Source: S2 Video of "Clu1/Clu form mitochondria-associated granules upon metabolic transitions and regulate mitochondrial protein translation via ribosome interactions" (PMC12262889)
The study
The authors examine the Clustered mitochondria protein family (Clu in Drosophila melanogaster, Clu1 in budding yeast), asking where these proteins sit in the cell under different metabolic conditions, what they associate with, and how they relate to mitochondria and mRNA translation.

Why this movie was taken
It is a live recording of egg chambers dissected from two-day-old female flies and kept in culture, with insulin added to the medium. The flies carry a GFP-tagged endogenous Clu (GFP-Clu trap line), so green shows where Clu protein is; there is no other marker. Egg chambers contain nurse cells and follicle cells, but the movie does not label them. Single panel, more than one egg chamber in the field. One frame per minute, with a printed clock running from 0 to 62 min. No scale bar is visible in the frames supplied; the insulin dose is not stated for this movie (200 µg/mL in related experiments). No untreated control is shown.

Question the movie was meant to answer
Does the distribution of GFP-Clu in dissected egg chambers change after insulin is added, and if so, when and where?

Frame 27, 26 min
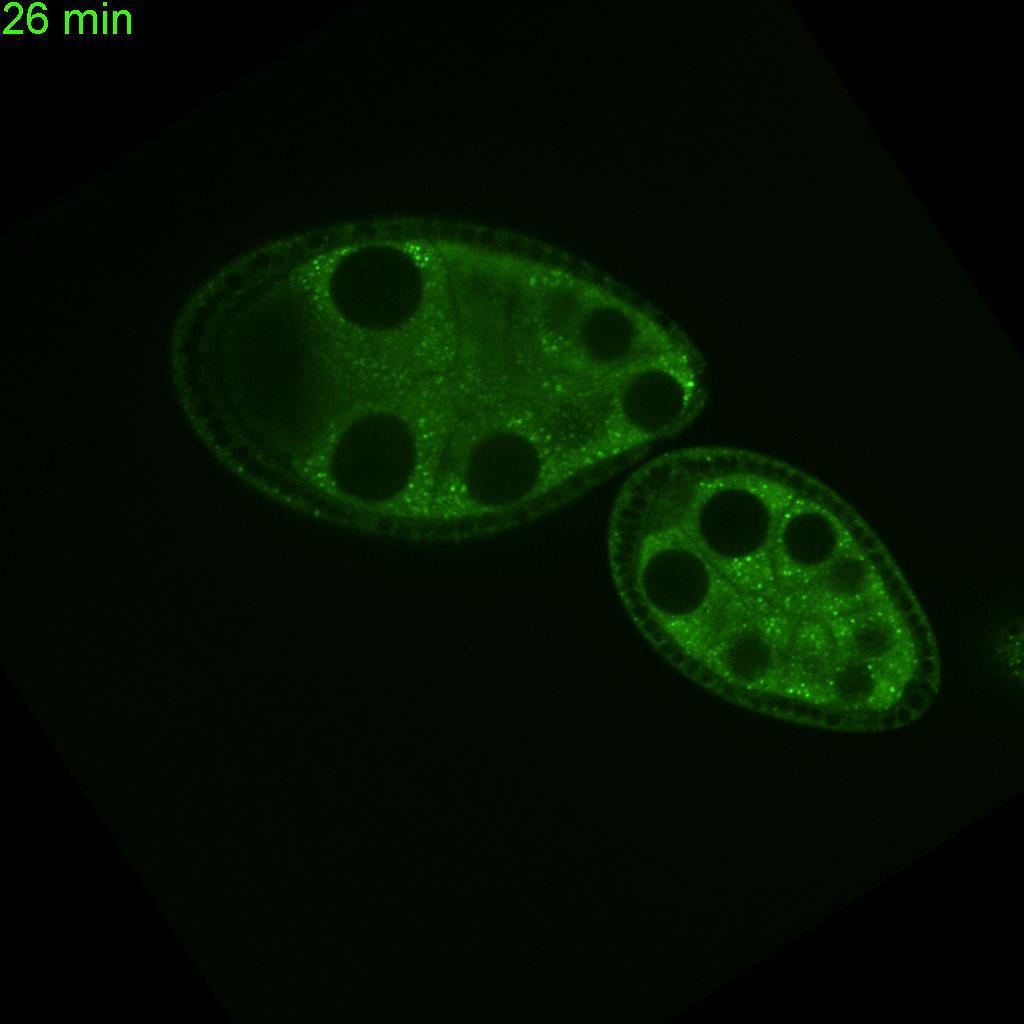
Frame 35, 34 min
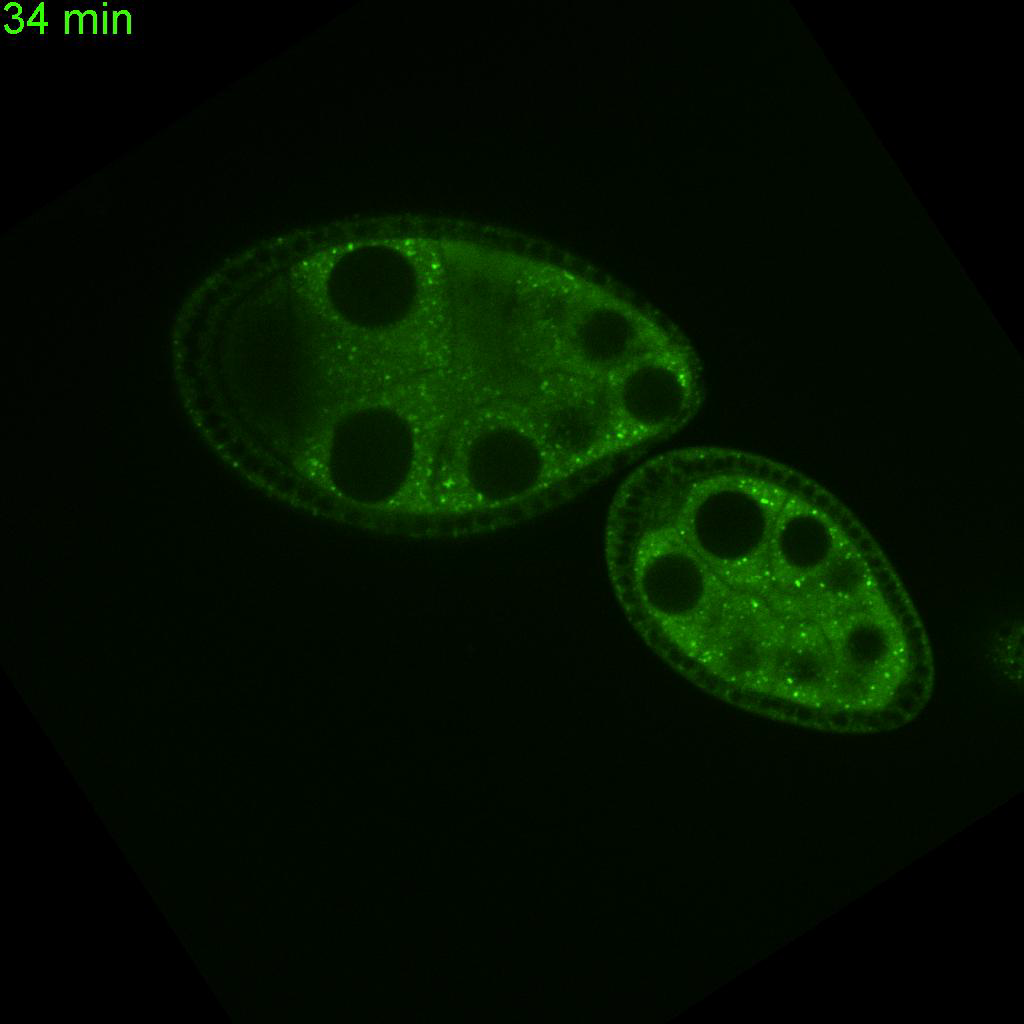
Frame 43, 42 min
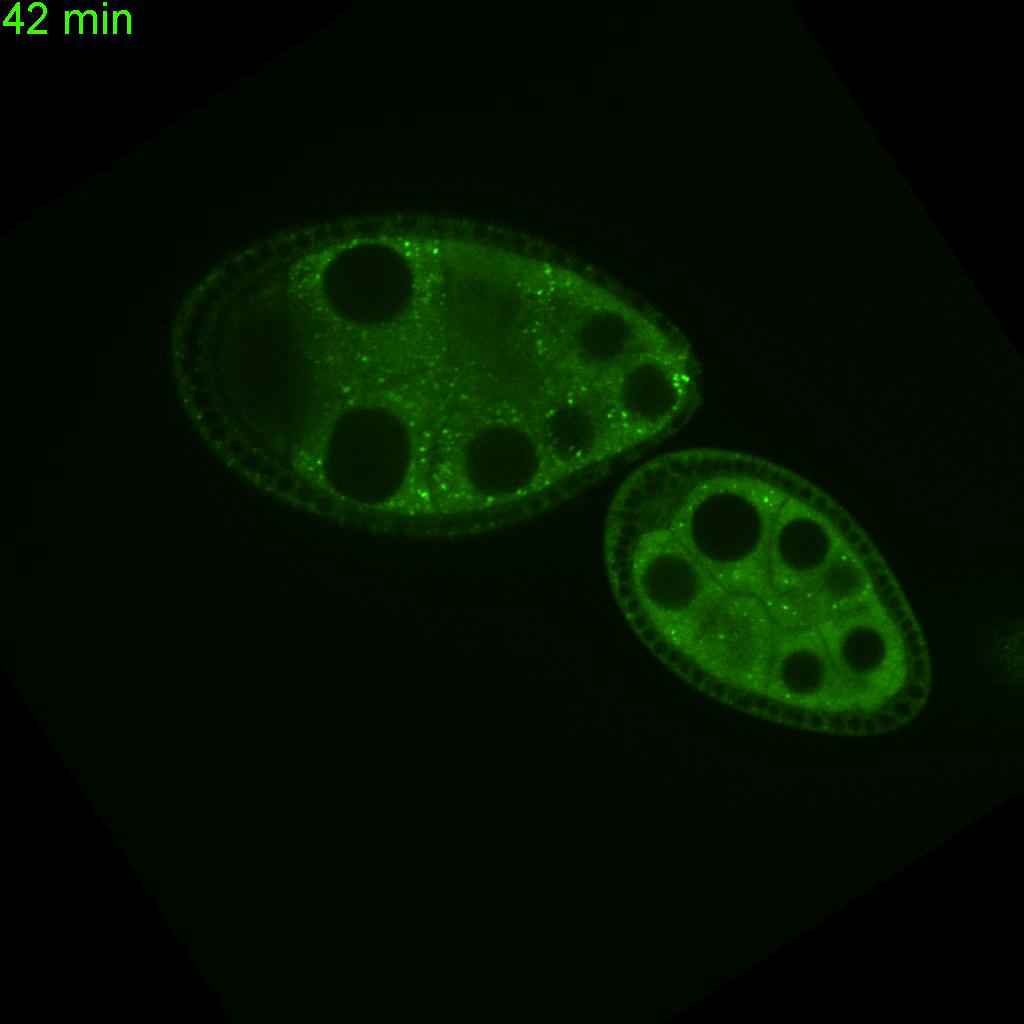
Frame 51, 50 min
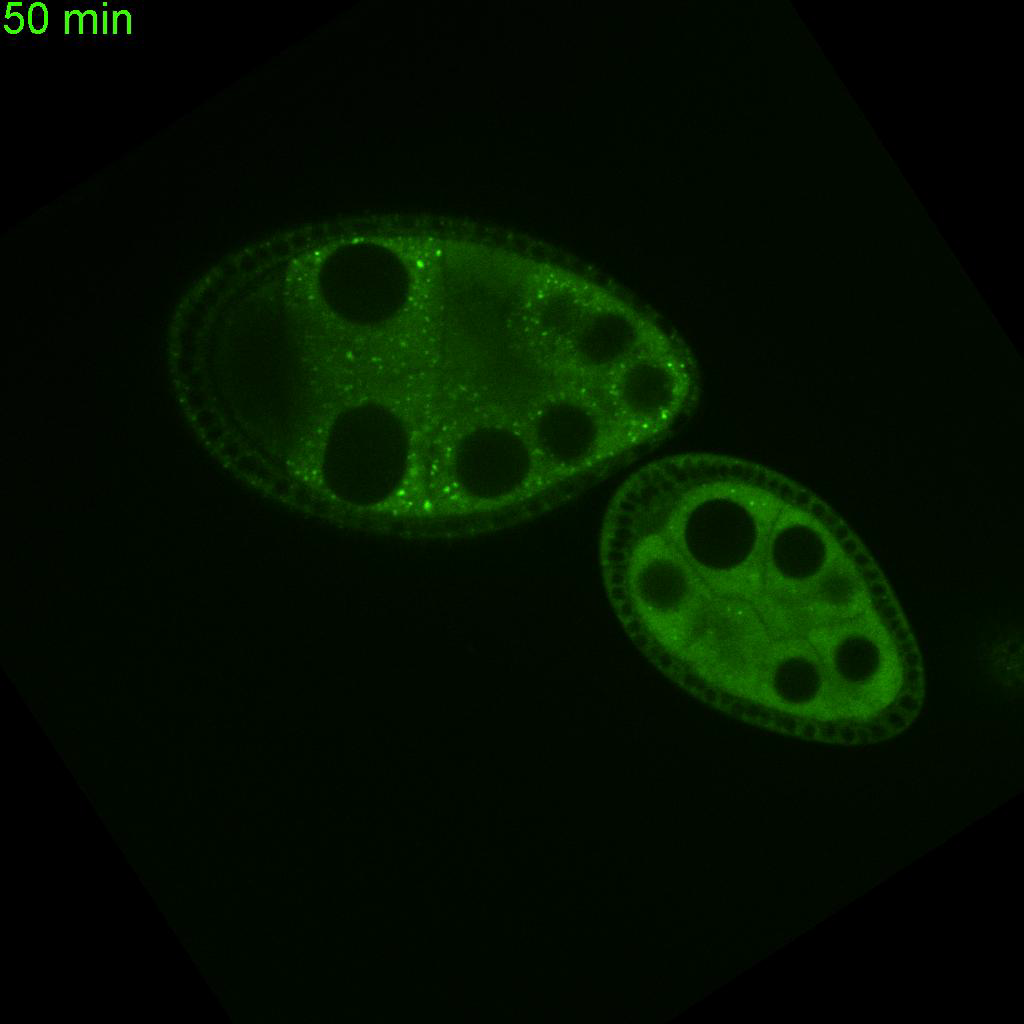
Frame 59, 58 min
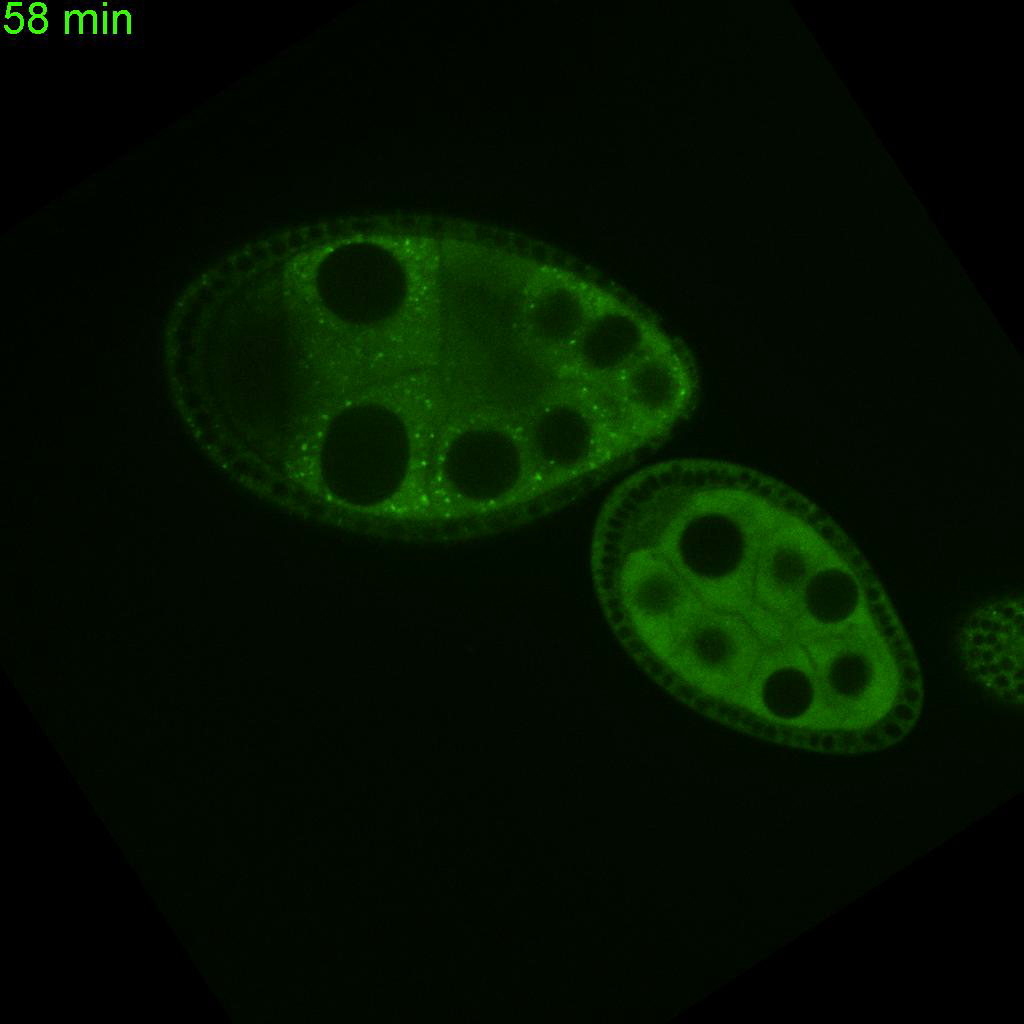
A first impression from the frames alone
Clu particle assembly is a transient pulse that reverses while insulin was presumably still present. Frames: the younger germline goes from smooth haze to many particles by about 26-28 min. It thins from about 30 min and is smooth again by 53-54 min, and the haze brightens slightly as particles vanish. It is still smooth in the new optical plane after the 55-57 min jump. The larger chamber's particles become fewer from about 50-58 min to the end. Established knowledge: Clu particles form in well-fed nurse cells and disperse under stress or without insulin. Inference: particles dissolve back into the soluble pool, through adapting signalling, rising culture or imaging stress, or nutrient or oxygen depletion. The background asks only whether the distribution changes, so a self-limiting response is an extra result.

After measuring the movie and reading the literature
Clu particles form after insulin, then dissolve again
In one of two fly egg chambers filmed after insulin was added, particles of the protein Clu built up for about 28 minutes and had all gone by about 52 minutes, while the larger neighbour had lost only about 40% of its particles by the end.

The cause of this reversal cannot be settled from the movie: there is no untreated, unilluminated, z-stack or fresh-insulin control. What can be settled is whether the particles go away. They do, completely in one of the two chambers scored and partly in the other.

Clu is an RNA-binding protein that gathers into particles in nurse cells of well-fed flies and spreads out under starvation or stress. In the younger chamber the germline starts smooth, reaches 34 spots per 10,000 pixels at 27 min, falls below one by 51 min and is at zero in the last frames. All six sub-regions rise and fall, and four detection rules agree. The larger chamber plateaus near 20 and ends about 40% lower, but the largest step of that fall spans a jump in optical plane, so it is weaker evidence.

Focus was the main worry, because the plane drifts and sharpness declines late. Counts in the younger chamber begin to fall while sharpness is unchanged. Blurring the peak frame to match frame 54 leaves 17 spots where the real frame has none. The final, softest frames are a poorer test: equal blur would leave only five or six. Bleaching fails, since total signal in that chamber is flat. Its haze rises about 4% as particles leave, which fits return to the diffuse pool; the larger chamber's haze instead falls.

For the cause, I give culture or imaging stress about even odds. The nearest paper I opened, PMC12136168, shows the same particles dispersing ex vivo with peroxide or without insulin, and extended imaging disperses granule proteins in worms. Against this, the source paper's control chamber still has particles after 15 min of imaging in insulin, and nothing here looks damaged. The neighbours shared one dish and one laser yet behaved differently. A self-limiting insulin response remains possible, and nothing here tests it.

The source paper does not mention the reversal. Its insulin figure, 5E, is fixed at 30 min, near the crest seen here. Its own reversals come from re-fasted flies and yeast. The original insulin paper could not be opened, so absence from print is not established.

What is left as new is modest: dispersal after an insulin response without deliberate stress, with different timing in two chambers. It is a useful warning about late time points in this assay. Fresh insulin or medium at 45 min, beside chambers kept dark until fixation, would separate the explanations.

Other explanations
1. Self-limiting insulin response (signalling feedback, desensitisation or insulin breakdown). For: smooth pulse in the younger chamber, signal retained. Against: larger chamber plateaus about 15-20 min and loses only part; fed flies keep and enlarge particles over 6 h (Fig 1A), though that is feeding in vivo; no pathway reporter. About 0.30.
2. Focal drift in a single plane. For: real drift, 15-25% lower sharpness late, jump at 56->57. Against in the younger chamber: sharpness-matched blur keeps 17 spots where 0 are seen, early fall at unchanged sharpness, loss in 6 of 6 sub-regions before the jump, none in the new plane. About 0.05 there; it may explain part of the larger chamber's fall. Without a z-stack it is not fully excluded.
3. Bleaching or degradation. Against: flat total signal in the younger chamber. About 0.02.
4. Handling or a medium change, including at the 27 px field shift of frames 10->11, or another unlisted cause. The 40 min no-insulin control has no particles (Fig 5E), which speaks against handling causing assembly but not dispersal. About 0.13.

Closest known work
Nearest opened: PMC12136168 (J Cell Sci 2025). Same fly line ex vivo: insulin restores particles by 15 min in chambers from starved flies; without insulin nurse cells with particles fall from 85% at 10 min to 42% at 30 min; peroxide disperses them. Left as new: dispersal after an insulin response with no deliberate stress or insulin withdrawal, and different timing in two neighbouring chambers. PMC11370489 (opened): its preprint, same results. PMC9434235 (opened): extended imaging disperses germ-granule proteins in worms; different proteins and animal. PMC7196838 (opened): CLUH granules increase on starvation in hepatocytes, opposite nutrient sign. Sheard et al. 2020 (PMC7080587): the original insulin paper, could not be opened and may contain a longer time course.

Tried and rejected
First spot-count script gave no output, replaced by a check. Bleaching, repeated frames, detection threshold and the frame 56->57 jump were tested and do not explain the younger chamber. Individual nurse cells were not segmented, so no per-cell count is claimed. Whether single particles shrink or vanish abruptly was not resolved. Follicle-layer counts rise and partly fall in the larger chamber, but nuclear texture contaminates them and the younger layer is unclear; not used. The third chamber at the edge moves in and out of focus and was not scored.

